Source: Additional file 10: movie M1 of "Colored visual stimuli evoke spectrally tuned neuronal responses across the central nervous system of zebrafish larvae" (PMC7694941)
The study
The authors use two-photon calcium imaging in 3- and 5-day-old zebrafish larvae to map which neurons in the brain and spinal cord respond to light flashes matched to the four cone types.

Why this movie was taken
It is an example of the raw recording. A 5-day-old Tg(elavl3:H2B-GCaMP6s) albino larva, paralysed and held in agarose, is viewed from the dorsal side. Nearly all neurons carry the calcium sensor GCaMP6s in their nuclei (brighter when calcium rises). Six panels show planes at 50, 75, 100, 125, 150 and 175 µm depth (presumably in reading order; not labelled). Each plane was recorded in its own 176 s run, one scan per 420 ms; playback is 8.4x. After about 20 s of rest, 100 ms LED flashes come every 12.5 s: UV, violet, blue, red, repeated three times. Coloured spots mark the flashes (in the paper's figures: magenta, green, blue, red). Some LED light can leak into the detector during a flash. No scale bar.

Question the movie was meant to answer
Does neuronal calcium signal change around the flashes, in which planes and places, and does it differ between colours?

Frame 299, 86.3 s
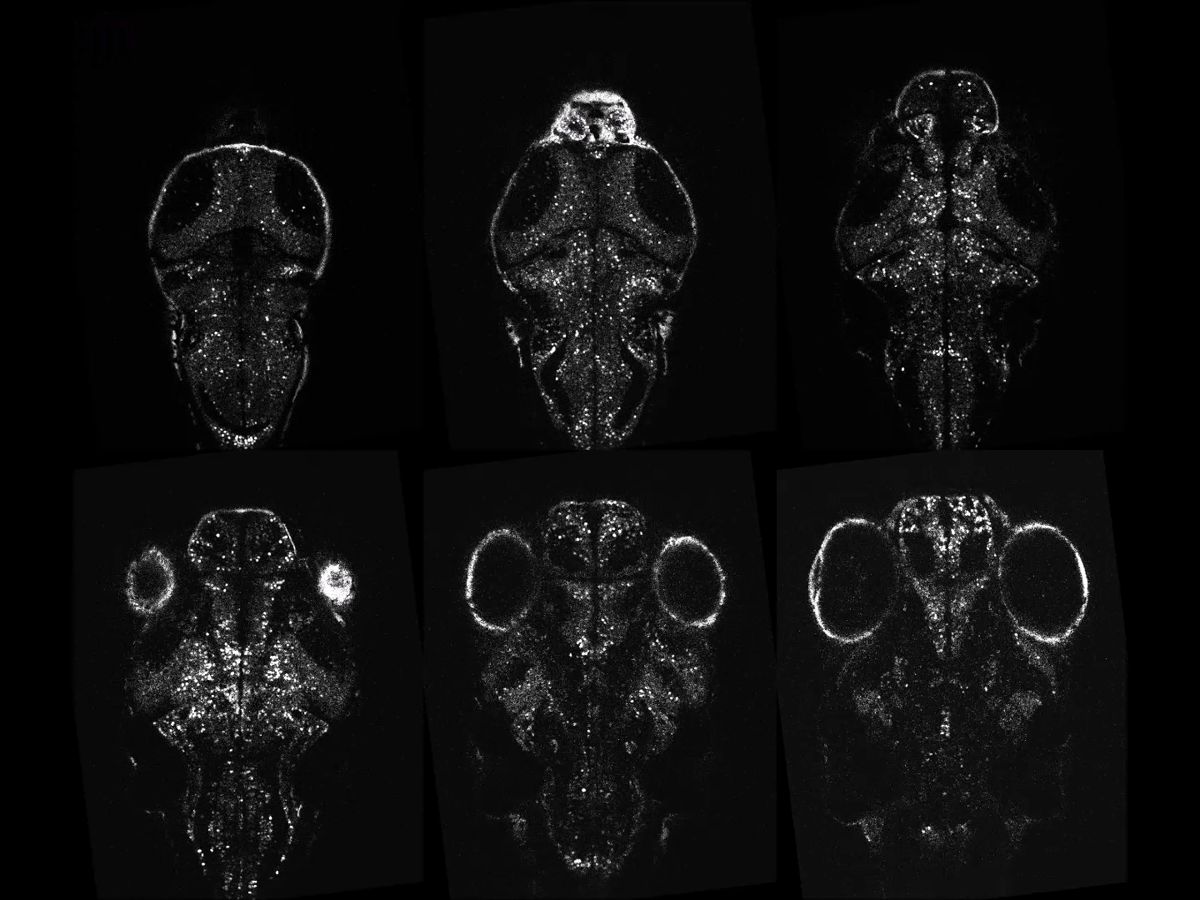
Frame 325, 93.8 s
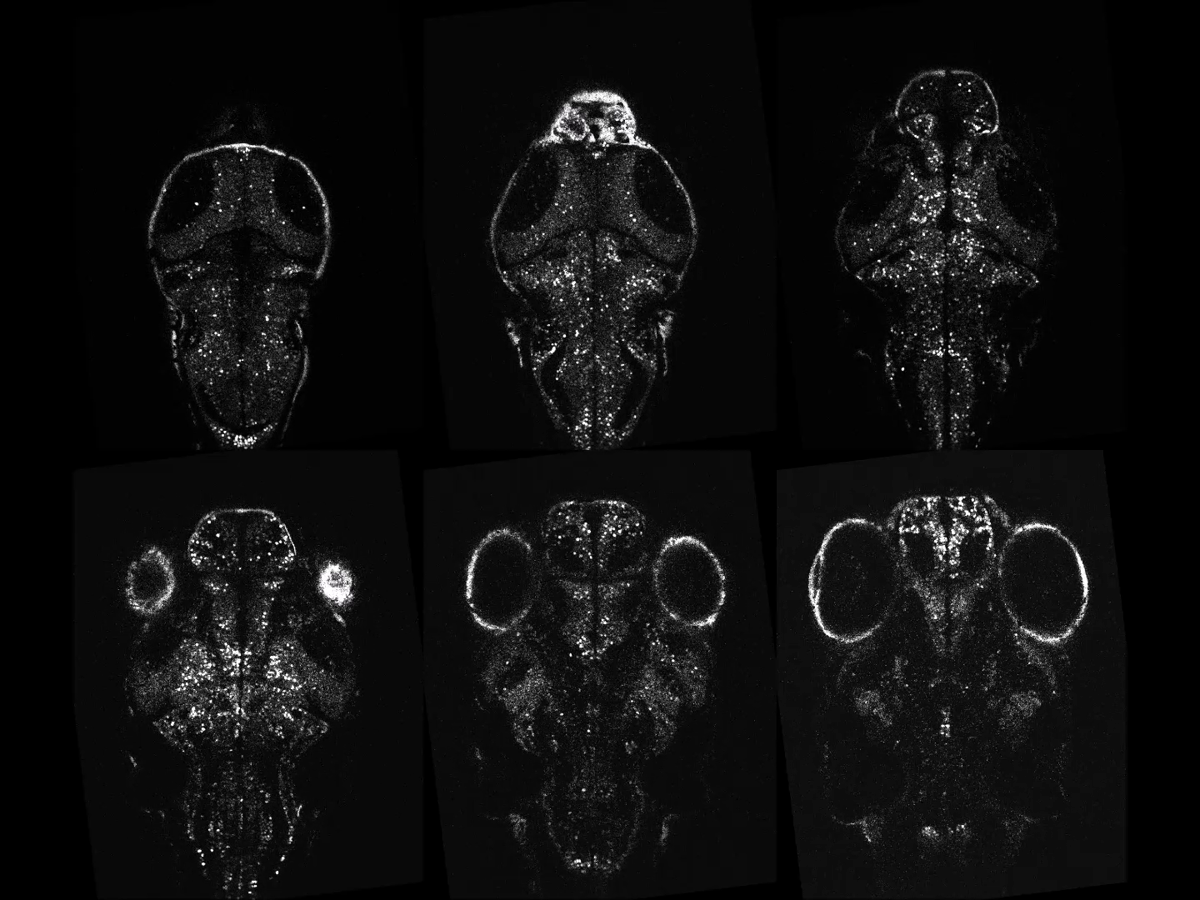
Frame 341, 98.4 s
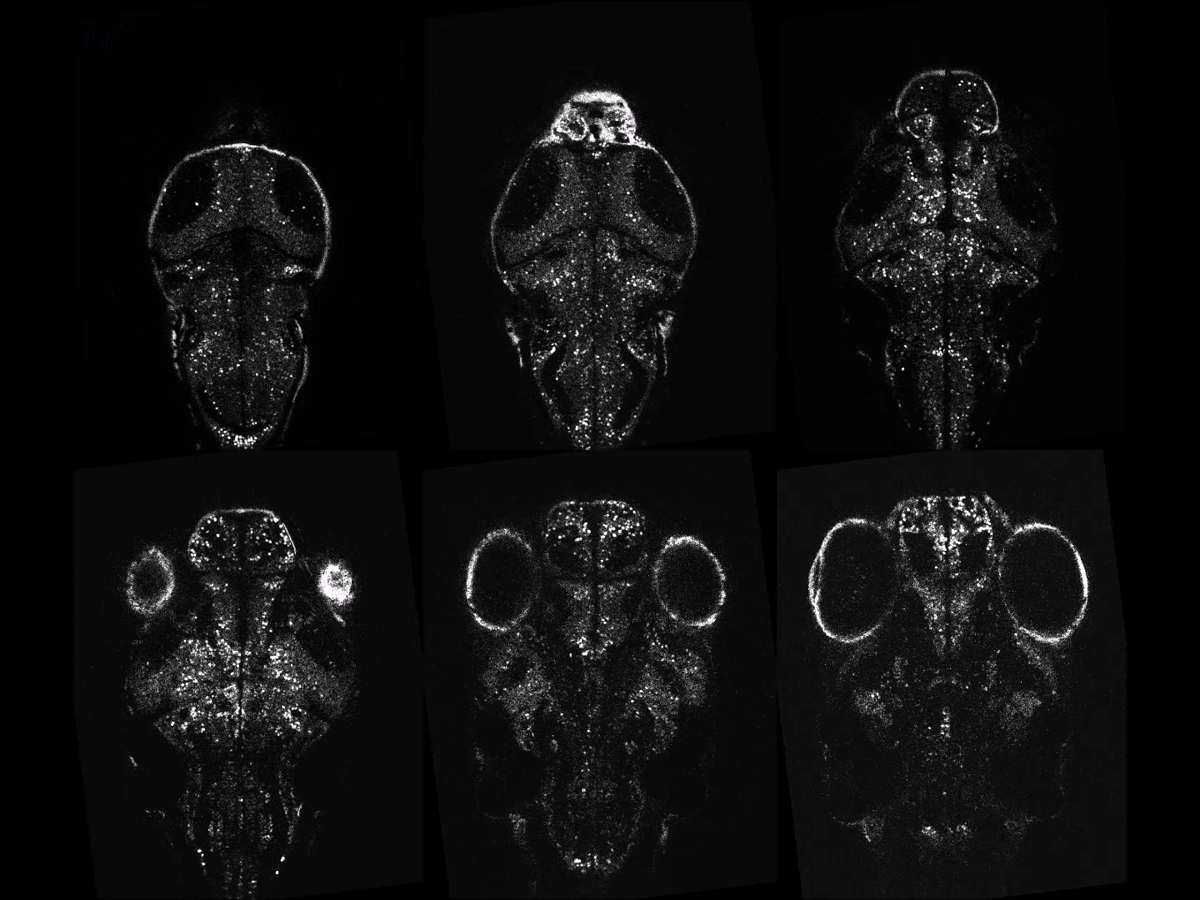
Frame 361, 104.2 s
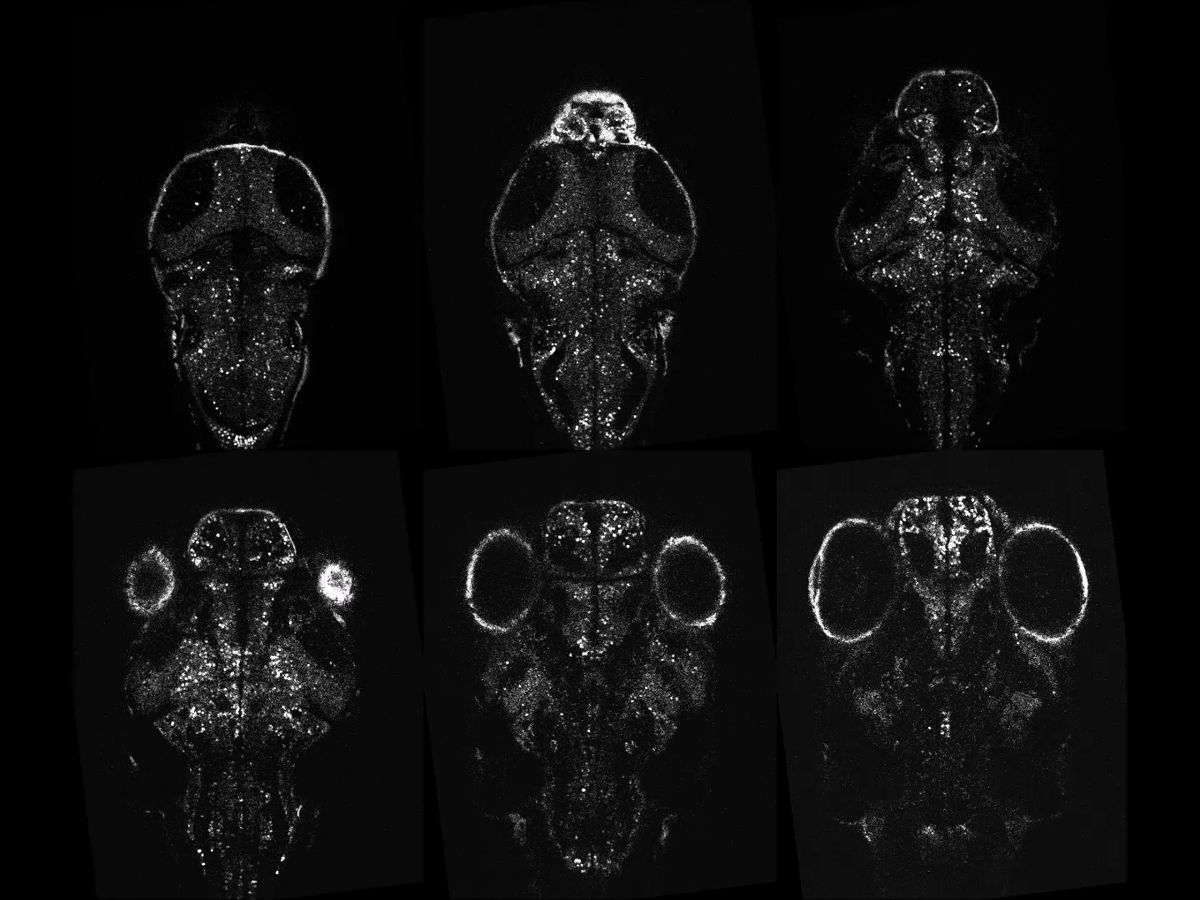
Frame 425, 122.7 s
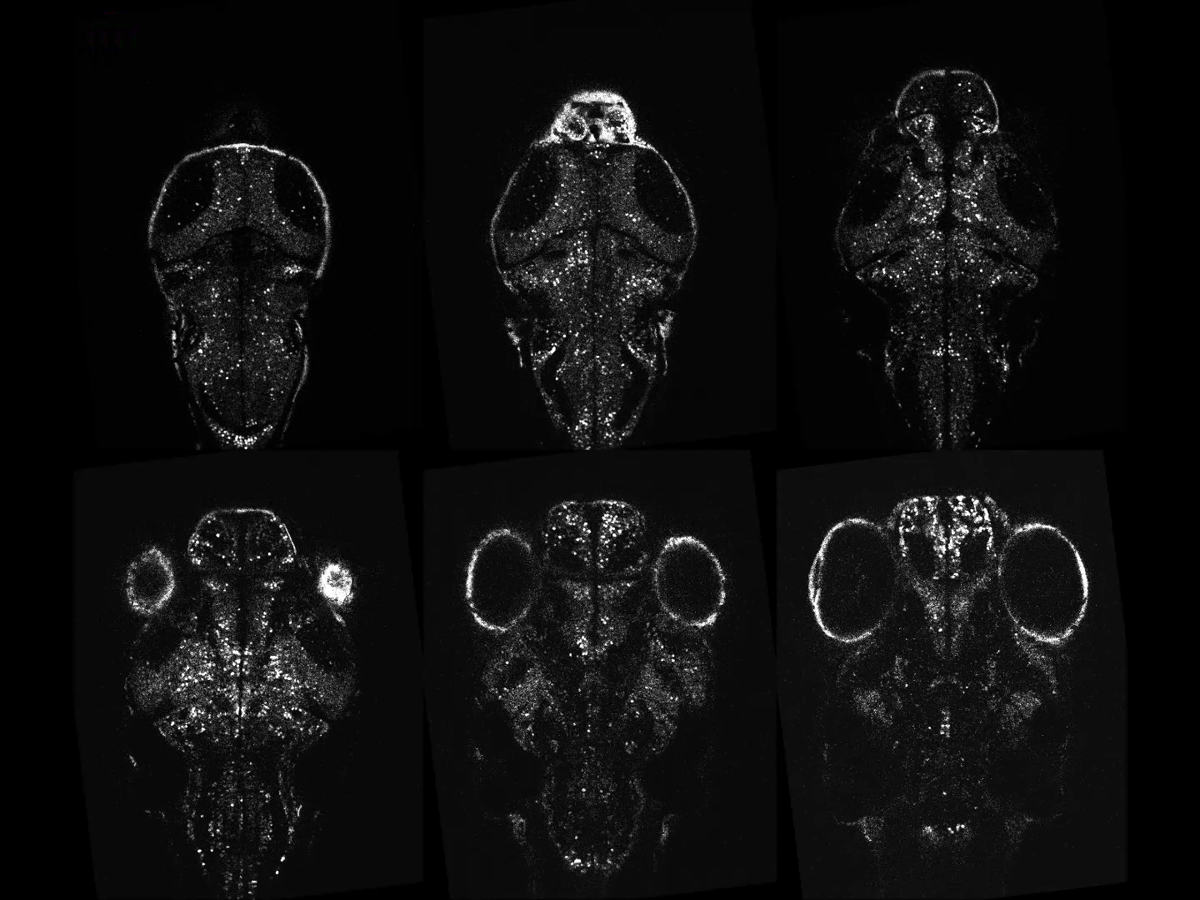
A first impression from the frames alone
Side switches fall on every second flash, about 25 s apart, then miss a beat. The columns change sides within about 2 s of violet (84.4 s), red (109.3 s) and violet (134.7 s), so the half-cycle equals two flash intervals. The matching red flash at 159.6 s fails, and the switch comes near 171 s without light. Other larvae are known to show flash entrainment of the probable turning region; locking to every second flash is my inference. Violet always gave right and red left, so colour, flash count and elapsed dwell time are fully confounded.

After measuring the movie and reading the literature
Hindbrain sides swap, sometimes right at light flashes
In one fish larva, left and right hindbrain groups take turns being active and two of five swaps begin sharply at a light flash, but swaps are not locked to every second flash over the whole recording, and flash locking of this circuit was already published in 2017.

What the claim needs and lacks: a flash-free run of this fish, other flash intervals, randomised colours and a motor record. None is available, and the tests that could be run went mostly against locking to every second flash.

Seen in one larva, one plane (75 µm), one run: neurons on either side of the midline in the front of the hindbrain take turns. Left and right are anticorrelated (r = -0.77), and 92% of 53 cells sorted before 66 s keep their sign later. Drift, saturation and stray light do not explain it. Position and behaviour suggest the known turning region or hindbrain oscillator; this identity is inferred.

Of five side switches, two start sharply at a flash: violet at 84.5 s (14 of 24 right-side cells rise) and at 134.6 s (16 of 24), both above every off-flash rise. The third, red at 109.4 s, is loose: right starts falling before it, left barely moves at first (2 of 22 cells), and the sides cross 4-5 s later. The other two, at about 10 and 173 s, have no flash. The failure at 159.8 s is confirmed.

The first half, which the reader left out, breaks the rule. Left dominates from about 10 to 84 s through five flashes; dwells are about 74, 30, 20 and 39 s. The first violet flash did nothing, so 'violet always right' is wrong. Blue at 46.6 s strongly lifted the already dominant left side (14 of 22 cells), without a switch. The three strong kicks are three and four flashes apart.

Statistics stay weak: shifting the flash grid gives p = 0.17 for switches and 0.095 for the three largest rises; average kicks are not above surrogates, and surrogate timing tests depend on the threshold. There is little 25 s power. The 100 µm run does not repeat the switch times.

My reading is spontaneous alternation that a flash sometimes tips (about 60%), with chance coincidence the main rival (about 35%). Wolf and colleagues already showed, in 12 fish with symmetric 100 ms flashes every 10 s, that flashes boost the side active or about to be and lock the rhythm at twice the flash period, one switch per flash. The slower ratio proposed here is all that would be new, and it is not established. The source paper's six figures, the text of all nine supplements and keyword searches of its text do not mention alternation.

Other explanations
1. Spontaneous alternation, chance coincidence (about 35%). For: shift p 0.17 and 0.095; switches at about 10 and 173 s without flashes; slight change before the 84.5 and 109.4 s flashes, although the pre-flash slopes are ordinary (73rd-83rd percentile). Against: three rises above every off-flash step.
2. Entrainment with a switch at every second flash (about 5%). For: three successive onsets at 83.5, 109.25, 134.5 s. Against: five flashes without a switch, missed beat at 159.8 s, little 25 s power; a full cycle would be 50 s, where power is 0.39-0.40, but 75 s is as strong. Surrogate p for the 0-5 s window runs from 0.003 to 0.94 with the crossing threshold.
3. Colour rule, violet to right and red to left (under 5%). Against: violet 34 s fails (1 of 3), red switches left only at 109.4 s (1 of 3).
4. Flash-evoked motor or eye commands that the columns follow (about 25%, overlaps the best explanation). For: broad hindbrain transients near 48, 66, 90 s, some off-flash. Untestable without a motor record.
5. Artefact (about 1%). Against: opposite signs on two sides, persistent rises, no drift or background step.

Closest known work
PMC5608914 (Wolf 2017, passages opened): symmetric 100 ms flashes every 10 s, two-photon imaging, 12 fish; oscillator period 20.5 ± 1.4 s, twice the flash period, i.e. one side switch per flash; each flash reinforces the side active or about to become active. Same: apparent circuit, flash length, flash-related one-sided rises. Different: four colours, 12.5 s spacing, one direction, one fish and run; the claimed switch at every second flash is a slower ratio, not established here. Left as new: only this unproven ratio.
PMC4841782 (Dunn 2016, passages opened): defines ARTR, medial and lateral clusters, slow alternation.
PMC10171858 (Wolf 2023, passages opened): slow alternation as crossings between metastable states, biased by unilateral light.
PMC12803470 and PMC12963418: seen in searches only, not opened.

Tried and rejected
Drift, saturation, bleed-through (rejected). Colour rule (rejected). 100 µm repeat: 6 of 9 crossings fall 2.6-3.2 s after a flash, 4 of them at single-flash spacing late in the run apart from one extra crossing, but this depends on threshold (0-5 s window p 0.007-0.87) and kicks are not above surrogates (p 0.85); not claimed. Planes 50, 125, 150, 175 µm: no clean mode of this kind. Favourable p values of 0.002-0.018 at one threshold at 75 µm were set aside as selected from many. Kick versus state r -0.14 to -0.47. The last switch near 172.4 s, where a thirteenth flash would fall, is one event and treated as chance. Not possible here: flash-free run, varied interval, randomised colour, motor record.

